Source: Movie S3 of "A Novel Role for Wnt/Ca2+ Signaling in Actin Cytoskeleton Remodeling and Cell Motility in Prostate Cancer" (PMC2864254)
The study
The authors measure Wnt5A in human prostate tissue and cell lines, and test what Wnt5A and the calcium-dependent kinase CaMKII do to the actin cytoskeleton and to cell movement, using scratch wounds in cultured cells.

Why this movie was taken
It is the inhibitor-treated half of a pair; Movie S2 is the untreated control. A confluent layer of human prostate cancer cells (PC3 according to the text and Fig. 7; the movie caption says only prostate cancer cell line) was scratched with a wound-making tool and given AIP, a cell-permeable peptide inhibitor of CaMKII (10 µM in the paper). It was imaged live in an Incucyte. Single greyscale panel, with no fluorescent marker described. The wound runs vertically between two cell sheets. The paper gives 1 h intervals; the printed clock runs from day 0, 0:00 to day 1, 1:43 over 28 frames. No scale bar. The frames shown carry no treatment label, so the treatment comes from the caption and file order.

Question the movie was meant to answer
How do the cells at the wound edges and in the gap behave over time when CaMKII is inhibited, and how does the wound width change?

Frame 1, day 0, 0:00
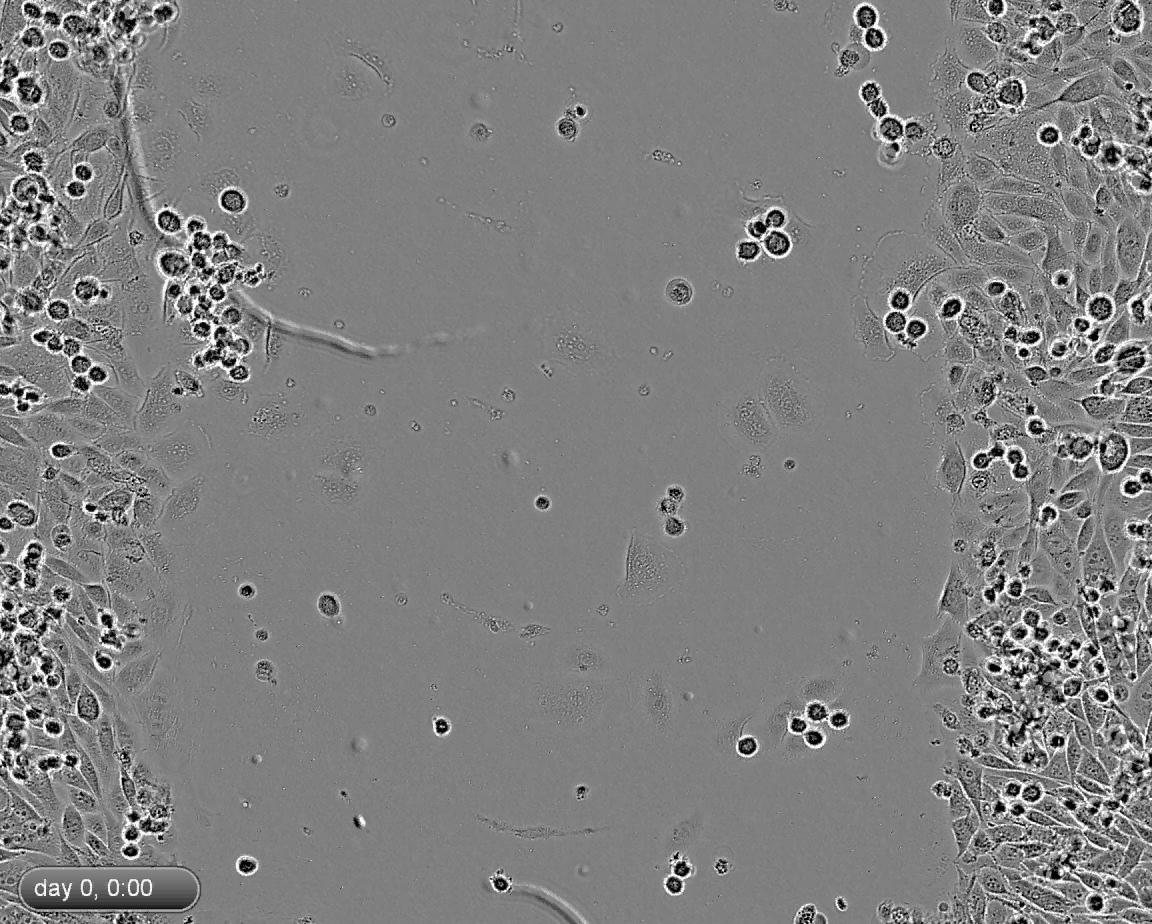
Two sheets of prostate cancer cells, reportedly PC3, face each other across a scratch that has removed the cells between them. In such wounds, edge cells normally extend actin-driven lamellipodia into the free space, grip the substrate through new adhesions, and pull their rear forward with actomyosin. PC3 cells are known to lack α-catenin and so cohere weakly, which lets individual cells leave the sheet as well as advance with it. CaMKII, activated by calcium-bound calmodulin, can influence actin organisation and adhesion turnover in other systems; AIP should block its activity, testing whether these cells need it to move. Kinase activity and actin are not visible here, only cell shape and position.

At clock zero the gap spans roughly two-thirds of the field. Behind its margins, spindle-shaped and polygonal cells are tightly packed, while several edge cells already spread thin, fan-like lamellae onto bare substrate, so they can still adhere and probably had some time to respond after scratching. Flat, granular cells scattered in the gap probably survived the scratch, and could later help fill it without the sheets advancing. Rounded, refractile cells, single or clumped, are probably dislodged, dying or, in some cases, mitotic; a still frame cannot separate these.

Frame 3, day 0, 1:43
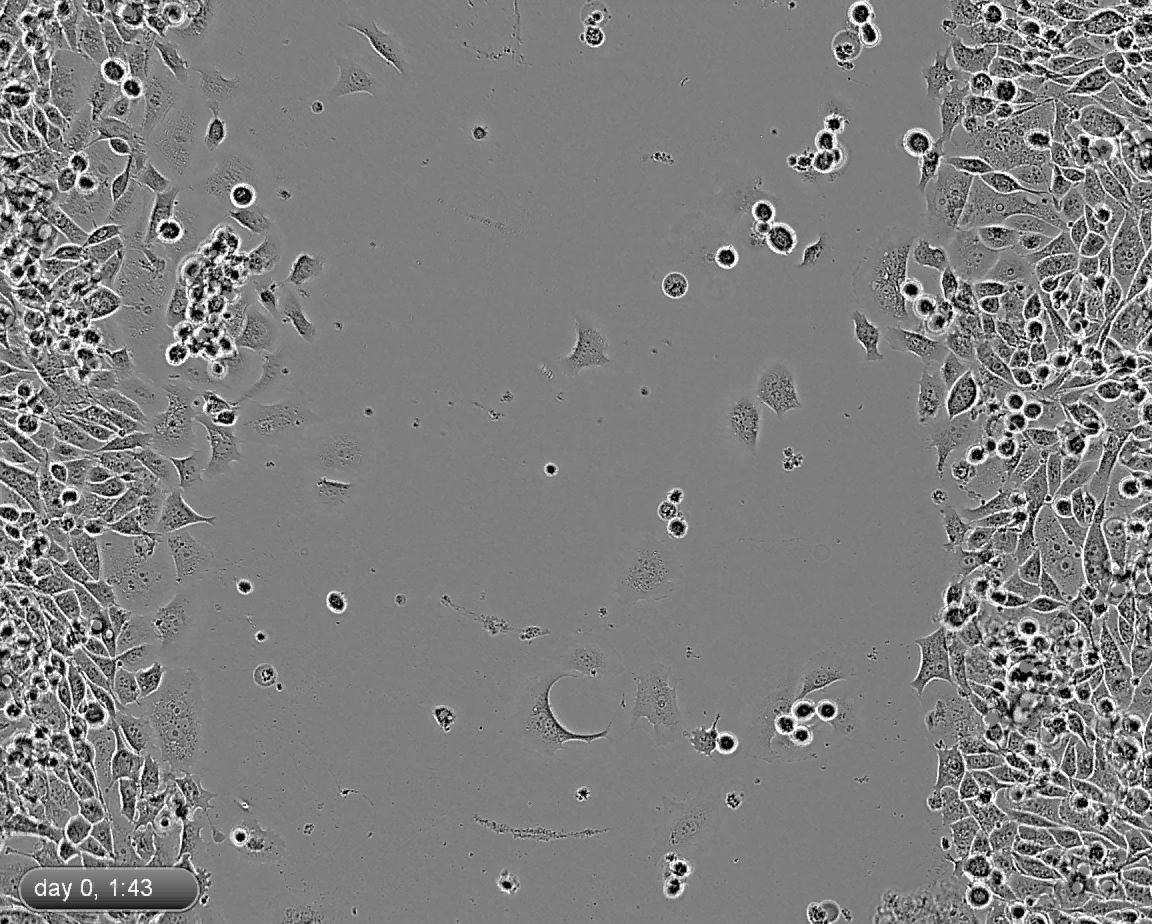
The cells are pulling in more than they are advancing: over this interval they lose thin, spread area and become compact and angular, while the two sheet fronts stay roughly where they were. The isolated survivors show it best. The faint, flat pair in the gap shrinks to smaller, sharper-edged bodies, and another cell becomes a crescent with a deeply concave side, a shape expected when cortical tension pulls the edge inward between remaining adhesions. Some edge cells have likewise traded broad lamellae for short points. A focus shift probably adds to the stronger contrast, but cannot explain the changed outlines.

Actomyosin contraction or weakened lamellipodial support is probably outpacing protrusion. CaMKII inhibition could do this. In the untreated field of Movie S2, edge cells and survivors mostly stay broad and flat over the same clock interval, so recovery from scratching alone is a weaker explanation, though peptide delivery, medium handling or a difference between wells is not excluded. Cells beside the rounded clump extend slightly farther into the gap, so movement is not abolished, though this barely narrows the wound.

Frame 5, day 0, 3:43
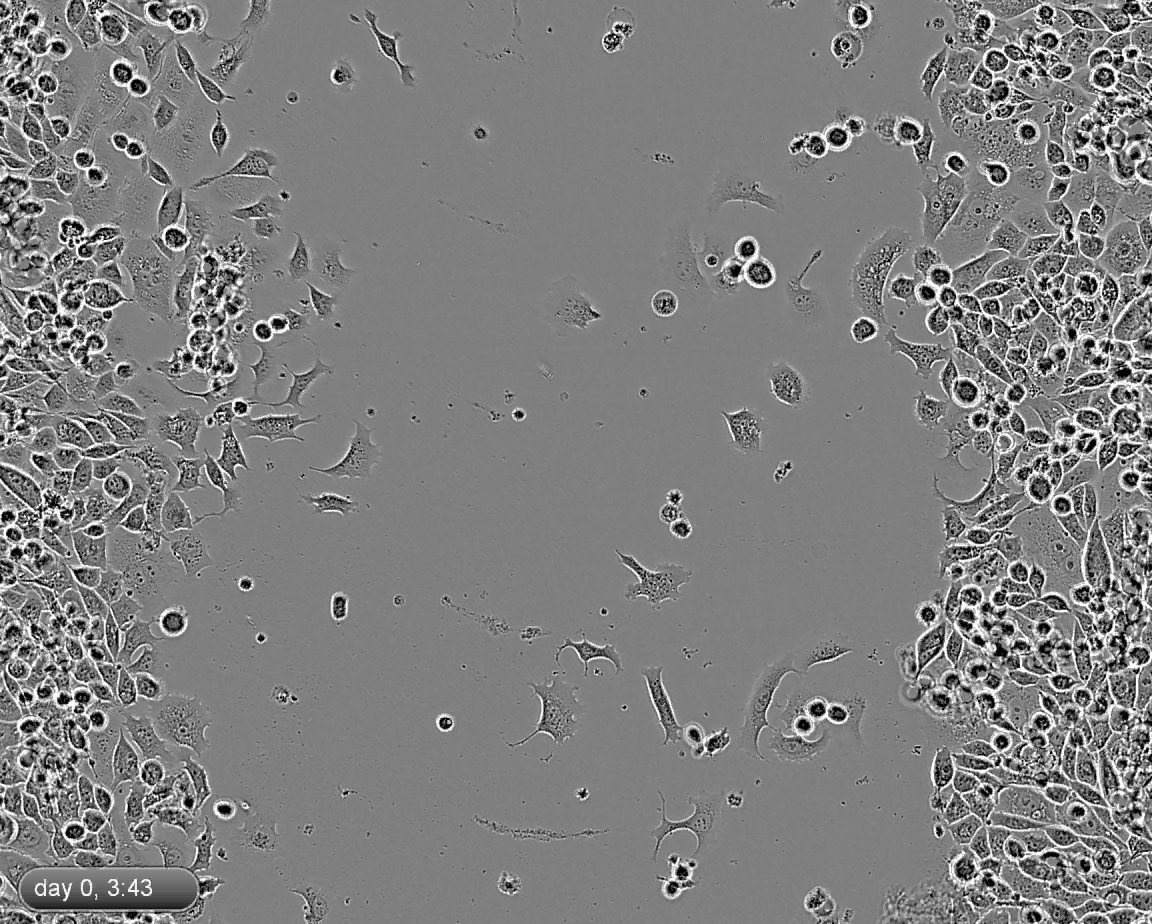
The cells keep contracting and reshaping, now with local release and repositioning, but the sheets gain little ground. In the gap, the crescent cell lets go of its long horn within an hour, then becomes a compact, multi-pointed body. Its cortex probably pulled until adhesions at that tip gave way, supporting the earlier tension reading. In other cells, CaMKII inhibition slows adhesion turnover; here at least some release continues.

A survivor near one margin rounds up, then partly flattens again without visibly dividing, so rounding need not mean death. Another becomes a broad body with a thin tail, and the flat cells beneath the rounded group draw apart. A deep concave arc also opens at the opposite sheet's edge.

Some edge and detached cells move or extend farther into the gap, yet its width changes little. The cells are motile, but their pulling and protrusion are probably poorly coordinated. By this clock time the untreated cells of Movie S2 have already pushed spread, elongated cells well into their gap, so the stalled advance goes with the treated field; one field of each cannot prove that AIP causes it.

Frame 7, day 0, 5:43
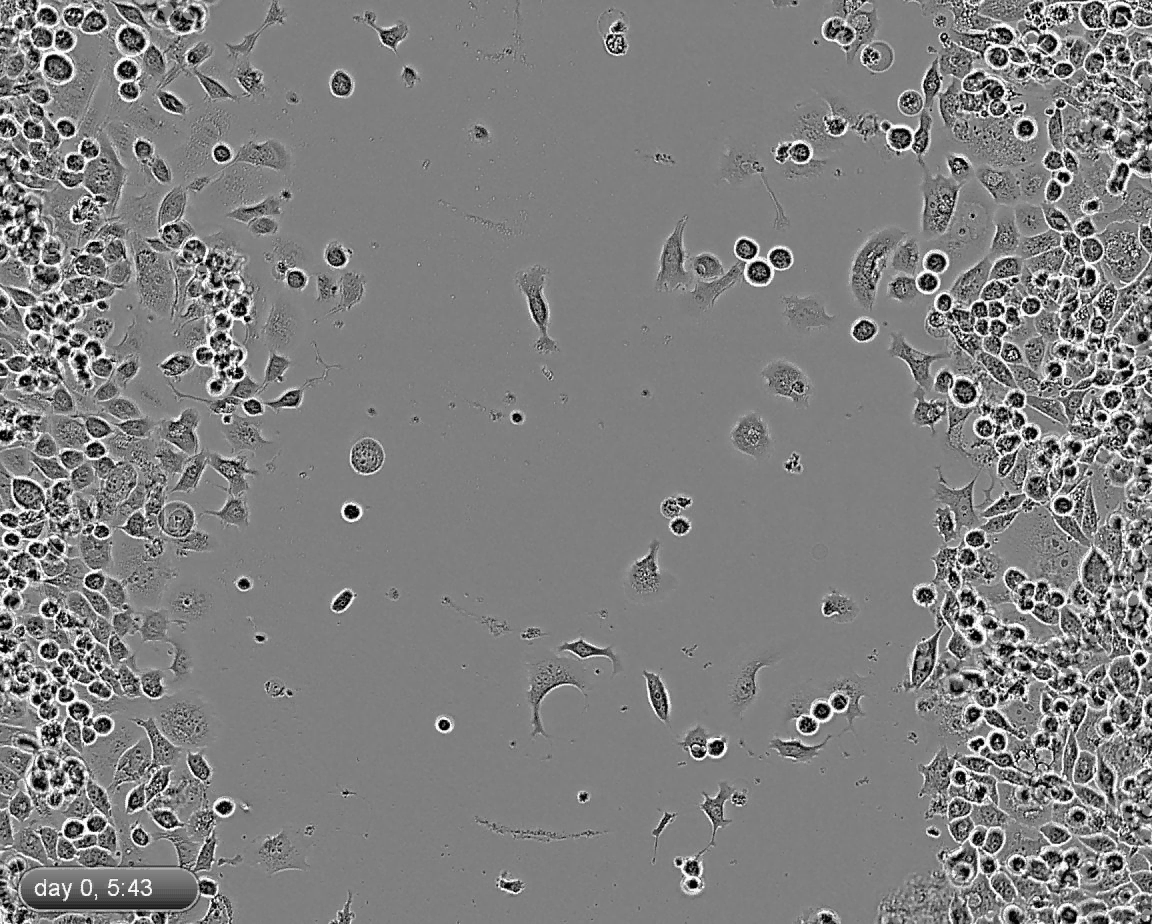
The cells keep cycling between spreading and contraction without turning that activity into net advance. Ahead of one sheet, two spread, pointed cells pull in within an hour and round up, one into a large granular sphere, the other into a small refractile one. Two flat cells near that margin round up later. Neither mitosis nor loss of adhesion is excluded, as no daughter pairs have appeared.

Elsewhere spreading resumes: the opposite edge's concave arc fills, first with a thin film and then with a broad, pointed cell, and flat cytoplasm appears beneath a chain of rounded cells. In the gap, a compacted survivor opens into a deep crescent, while another moves its body away from a long tail, which suggests that its rear releases slowly. The older concave cell separates into a compact body and a thin piece, perhaps a torn arm or a second cell.

Adhesion and tension therefore turn over, but polarity probably does not last. Cells cover only some 30-40% of the original gap, hardly more than at 3:43. In the untreated field of Movie S2 they already cover about two-thirds, and many are long spindles. This supports slower advance under reported AIP, though from one field each.

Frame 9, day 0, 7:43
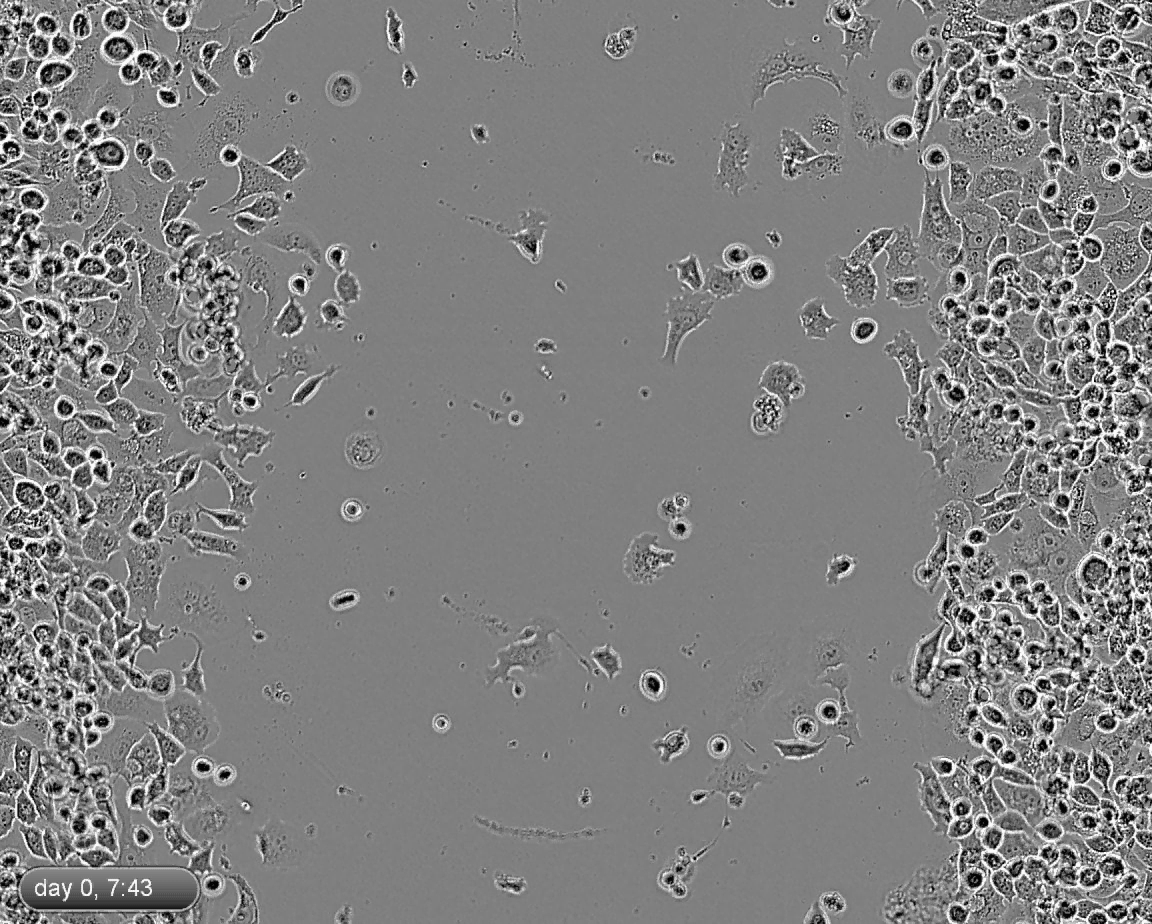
The cells complete rear release and even move their bodies, but these steps still do not add up to closure. The spindle-shaped survivor draws its body away along a thin, beaded tail; an hour later the tail is gone, leaving a small piece behind, so its rear adhesions probably outlasted the membrane. The crescent cell's arm likewise thins to a thread, then disappears. The long-tailed cell noted earlier lost its tail within an hour, so its release was delayed rather than persistently slow.

Spreading continues alongside: near one margin, rounded cells give way to angular cells and a broad, concave one, and thin cytoplasm refills the arc in that sheet. Its leading cells lie along the edge rather than into the gap, perhaps why the front barely advances.

Another survivor rounds into a lumpy, bleb-like cluster against its neighbour, from strong contraction or early death. The large granular sphere and small refractile cell stay round without visible daughters, making ordinary mitosis less likely.

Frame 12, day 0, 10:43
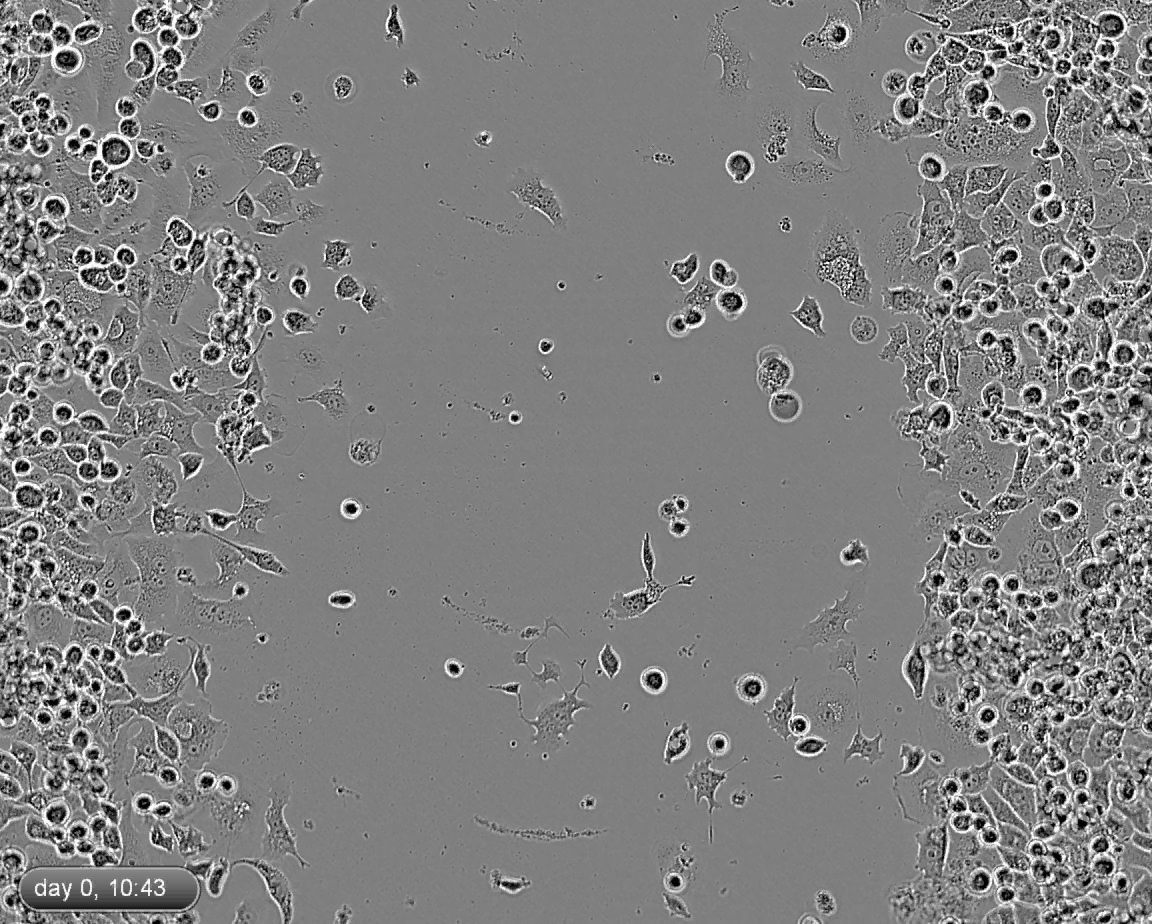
The cells are still motile, but some now look as if they are dying. In the blebbing pair, the flat neighbour rounds up within an hour, then the pair becomes several spheres, ending as a granular body beside a smooth, pale balloon. Such swelling suggests failing membrane integrity, favouring death over contraction alone. A refractile cell near the margin also turns dull without spreading, probably from leakage.

Elsewhere, tension keeps reshaping living cells. The survivor that shed its beaded tail spreads, then elongates, moving on and off a streak of cell remnants that has lain on the substrate since the start. The large flat cell hollows into a crescent, then pulls away as a star-shaped body, leaving pieces behind. An arched survivor resolves into two separate spread bodies, perhaps two cells.

One spread cell rounds by 9:43 and is replaced by a small round pair at 10:43, so division is possible, though fragmentation is not excluded.

A few edge cells reach farther inward, but the wound stays wide open, whereas the untreated cells of Movie S2 have bridged most of theirs by this time. A balloon-like vacuolated cell and blebbed spheres also appear there, so such deaths cannot be credited to AIP.

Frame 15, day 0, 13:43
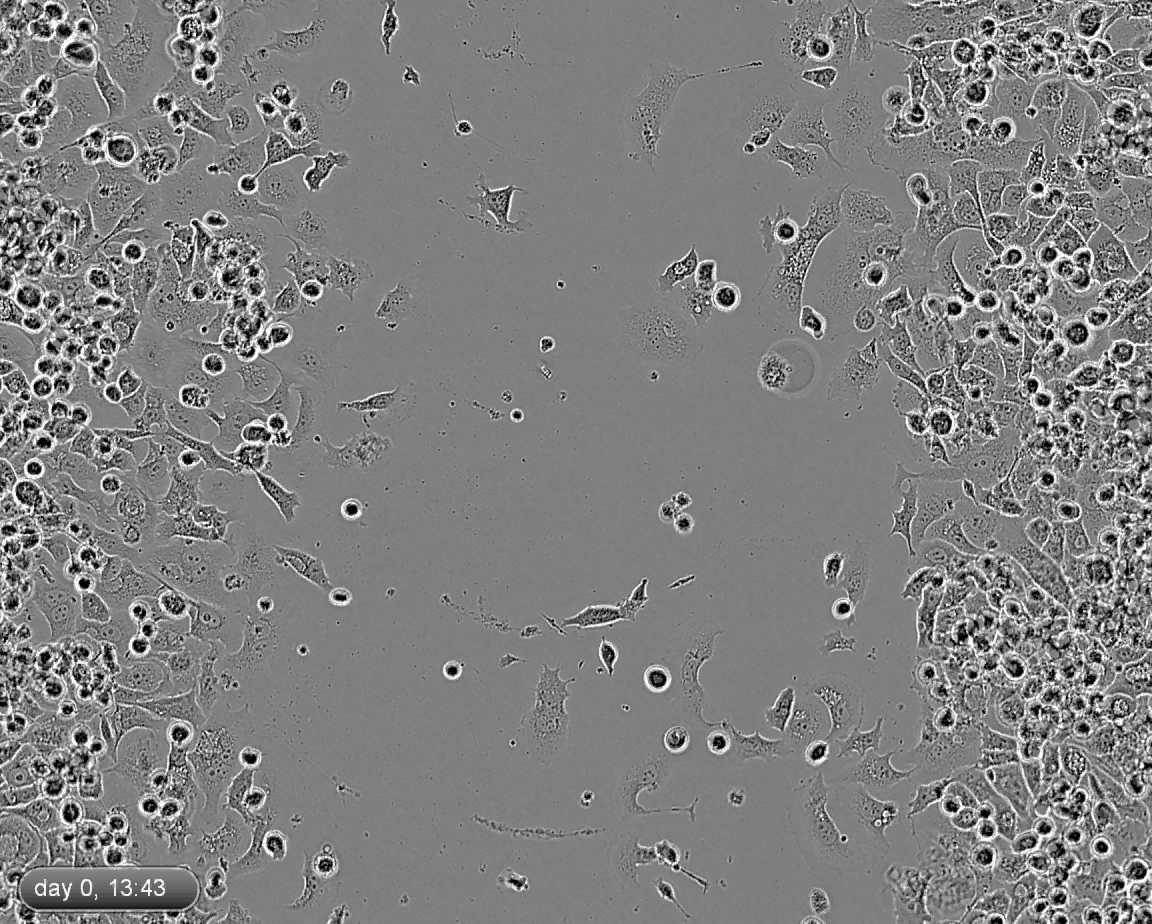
Some cells now recover from rounding and move with brief polarity, so rounding is clearly reversible here. Near one margin, a sphere flattens within an hour, becomes a crescent, then elongates farther into the gap. The small round pair seen at 10:43 is replaced within an hour by one broad, thin cell, which argues against fragmentation by death; with no second daughter visible, failed division or simple respreading are both possible. Another survivor pulls its rear off the side facing its sheet, becomes a crescent with its convex front toward the gap, then trails a long tail. Protrusion, adhesion and rear retraction can therefore still work together in individual cells. The survivor beside the old remnant streak instead contracts back over it into a star shape, so direction does not always persist.

The dying pair swells into one pale, thinning balloon with a granular mass at its rim, probably from water entry as ion control fails. Elsewhere, a spread cell rounds, forms an unequal pair, and then a flat cell appears beside a round one: possible division, not proven.

Several edge cells move inward, one freeing its tail from the sheet, but the gap narrows only slightly, to roughly 60% of its starting width. The untreated cells of Movie S2 now cover their whole gap.

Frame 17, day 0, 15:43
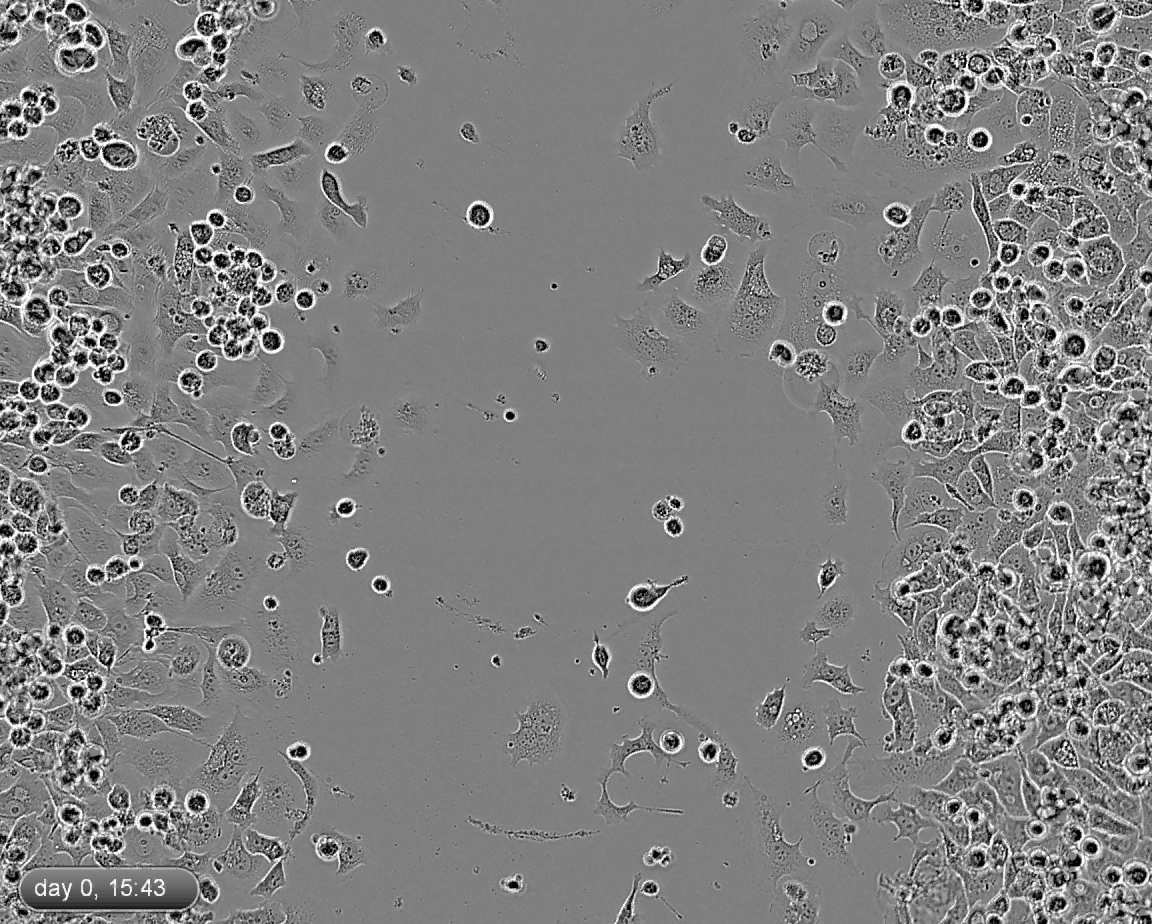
Individual cells re-establish adhesion and polarity, but often in directions that do not close the wound. Ahead of one margin, two refractile cells become flat and angular, and a sphere in the cluster farther into the gap spreads into a granular disc, adding weight to reversible rounding. A flat neighbour extends a thin front and crawls largely parallel to the wound edge, so it can migrate yet adds little to closure.

Other cells do move inward. One elongated cell advances while its trailing tail stays anchored, and a Y-shaped body resolves into two separate spread cells nearer the gap. An elongated survivor lying beside a second remnant streak draws its body away into its front arm, then rounds. The star-shaped survivor on the first streak also rounds within an hour and stays round; mitosis and lost adhesion both remain possible. The balloon fades beside its granular remnant, supporting death.

The cell-covered share of the gap barely rises in these two hours, and the bare channel is still just over half its starting width. Flat, loosely spaced cells lie well ahead of the packed sheets, which themselves hardly move. The untreated gap of Movie S2 is already closed, so closure here is clearly slower, although the movies alone do not show that CaMKII is the reason.

